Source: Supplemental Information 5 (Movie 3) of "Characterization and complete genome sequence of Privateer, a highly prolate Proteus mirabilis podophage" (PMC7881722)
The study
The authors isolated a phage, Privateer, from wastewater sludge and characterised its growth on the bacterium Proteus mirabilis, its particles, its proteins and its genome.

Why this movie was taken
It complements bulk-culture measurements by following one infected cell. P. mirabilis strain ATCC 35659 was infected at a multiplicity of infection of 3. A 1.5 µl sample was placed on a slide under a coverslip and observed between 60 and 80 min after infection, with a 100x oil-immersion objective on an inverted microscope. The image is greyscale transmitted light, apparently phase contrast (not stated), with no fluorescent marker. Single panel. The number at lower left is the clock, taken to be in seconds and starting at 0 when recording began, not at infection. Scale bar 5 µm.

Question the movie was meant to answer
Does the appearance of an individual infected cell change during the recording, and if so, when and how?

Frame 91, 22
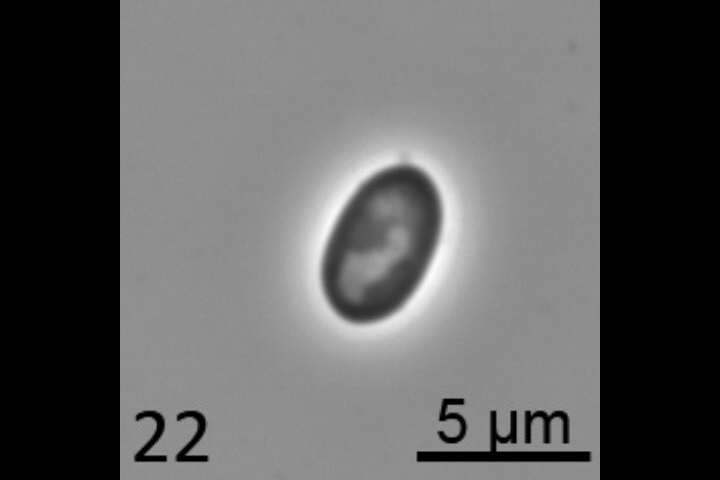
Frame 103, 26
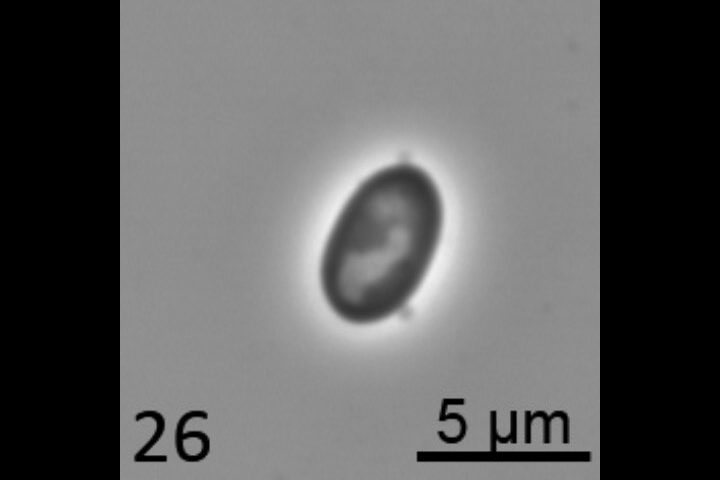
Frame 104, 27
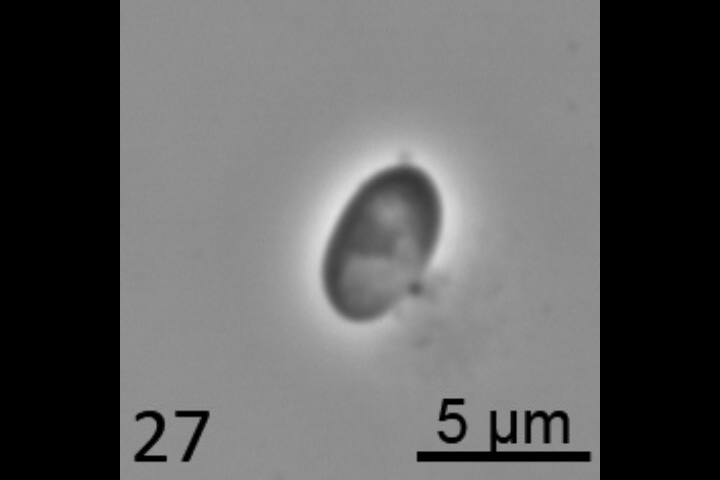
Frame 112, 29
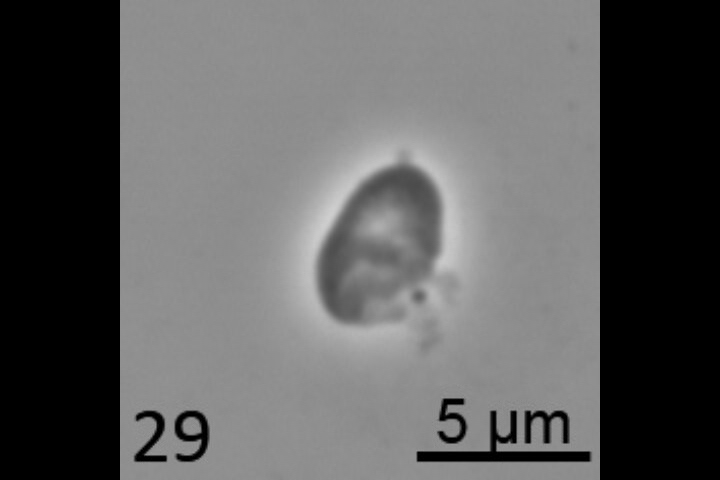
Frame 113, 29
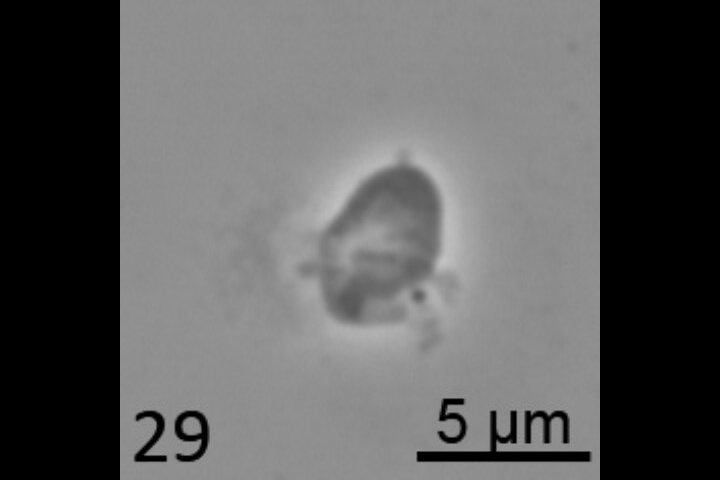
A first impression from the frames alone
A smooth grey boundary appears across part of the ragged first breach before the cell bulges again. Seen: around frame 107 the near pole beside the breach is gapped and granular. By frames 111-112 grey material fills much of that gap and ends in a smooth edge close to the old outline, reaching toward the small dark body. Known: fragmented membrane reseals in seconds or less. Inference: the breach may have been closed by resealed inner membrane or a gel plug, giving a physical cause for renewed pressure. The notes record grey material moving in, but not that its smooth edge precedes the bulge. A relaxed flap of wall, or a change of focus, could look similar.

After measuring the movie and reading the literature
One burst bacterium swells, then bursts again elsewhere
In one of three filmed phage-infected bacteria, the cell tore at one end, shrank about 4%, swelled to about 6% above its pre-tear outline in roughly 1.5 seconds and burst at a second place; the smooth grey edge at the first tear was completed only late in that swelling and left part of the tear open to view, so it is not evidence that the tear healed.

Does a smooth grey boundary seal the first tear in a phage-lysing Proteus cell, and so explain why it bulges again? No dye marks membrane or DNA here, so closure and pressure cannot be tested directly, and everything below rests on one of three filmed cells.

What is seen. The cell tears at its lower right at frame 104, expels a plume and loses about 22% of its integrated darkness. The rest of the outline recoils by 4.3%, with its minimum at frame 106. It then grows: -3.8% at 107, back to the start at 110, +5.6% at 112. A second edge estimator agrees. Opposite sides move outward together, so this is not drift, and fading or blur does not mimic it. Darkness falls only about 4% from 107 to 112. At 113 the left flank ruptures with a new plume and a further 23% loss.

The edge. It is real but composite. A grey patch near the dark body is there from frames 106-107. Between it and the dark pole lies a pale, drained pocket still faintly outlined by what may be leftover envelope. The pocket stays pale through 110 and darkens in one step at 112. The completed edge therefore comes about 1.2 s after regrowth began, though just before the second rupture. It also does not span the tear: a bright gap remains beside the dark body. After the second rupture the filled pocket does not recoil but sags slowly.

What it means. I favour partial blockage of the tear, water uptake by retained contents and failure of the weakened envelope elsewhere (about 0.5). The edge is more likely material pushed into a leftover pocket than the seal behind the pressure (about 0.1 for the seal). Evidence against closure: exterior particle motion falls but never returns to its pre-lysis level, rim contrast keeps dropping, and in the rod of supp-4, plainly open, the intact side also moves outward about 2 px, partly drift. Gel swelling or wall softening without closure remains a serious rival.

Repeat. Neither other movie shows regrowth followed by a second burst: one cell recoils about 3% and empties, the rod empties in a few frames.

Print. The paper describes an abrupt explosion, and the caption says lysis 'begins' at about 26 s; the figures opened show no single-cell lysis. The nearest paper opened infers resealing in shocked E. coli from two-phase GFP loss. What is left as new is the visible regrowth and second rupture in one phage-infected cell.

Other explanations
1. Inner membrane resealed across the tear (the first reader's idea). Untested. For: fast vesiculation of broken membrane is published; darkness loss slows. Against: the edge completes about 1.2 s after regrowth starts, a bright gap remains beside it, and the fill does not recoil at 113. A seal deeper inside is not excluded. About 0.2, overlapping with blockage.

2. Gel expansion or wall softening without closure. For: granular debris, pocket stays filled after the second burst, outward wall motion in the open cell of supp-4. Against: plume and 23% darkness loss in one frame at 113 look like pressurised release. About 0.35.

3. Wall flap or ghost envelope becoming visible, as a contributor to the edge. For: the x = 375 edge never wholly vanished; the right patch is there from 106-107. Against as the whole story: the pocket interior darkens about 10 grey levels in one frame. About 0.5 as contributor.

4. Cell flattening onto the glass. Would enlarge the outline with little darkness loss; does not readily give the second plume. Not tested. About 0.1.

5. Focus change, drift or halo fade. Against: steady dark body, outward motion on opposite sides, halo below unchanged, contrast null 0.0, blur null of opposite sign. About 0.05.

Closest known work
Nearest paper opened: PMC3869158. E. coli lacking mechanosensitive channels, hypo-osmotic shock: 5 of 14 cells lose GFP in two phases, 'consistent with an initial membrane rupture resealing', and phase-dark cells are retained. Same: rupture with partial loss, inferred reseal within seconds. Left as new: in a phage-infected cell, visible recoil, regrowth past the starting outline and a second rupture elsewhere (1 of 3 cells). Closure itself is not new and not shown here.

PMC4197780 (abstract only): lipid vesicles, osmotic swell-burst cycles with transient pores. Same physical cycle; no wall, not bacteria.

PMC8289217 (opened): T4/T7 lysis of E. coli, membrane fragments quickly vesicularise; free vesicles, no re-inflation of the parent cell in passages read.

PMC4834629 (opened): P. aeruginosa explosive lysis, fragments curl and self-anneal; same difference.

PMC10865782 (opened): phage lambda, mostly one polar blowout leaving a ghost; contents 'escape from a single S-hole'.

PMC8372035 (opened): beta-lactam bulging and lysis; no reseal-and-burst sequence in passages read.

PMC8055701 (abstract only): membrane damage with cytoplasmic outflow.

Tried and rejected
Fixed-threshold whole-cell area: includes tear and plume, replaced by an outline excluding the tear sector, checked with two estimators. Polar radii in the breach sector: the edge finder jumps between edges, not used. Focus, drift, halo fade and contrast loss: tested and rejected. Frame loss at 111-112: no missing second. Supp-4 as a negative control for wall motion: not clean, because its intact side also moves outward and the cell drifts; this lowered my probability. A small darkness step at 97-98, before lysis, was not pursued. Searches for sequential bursting gave nothing close.

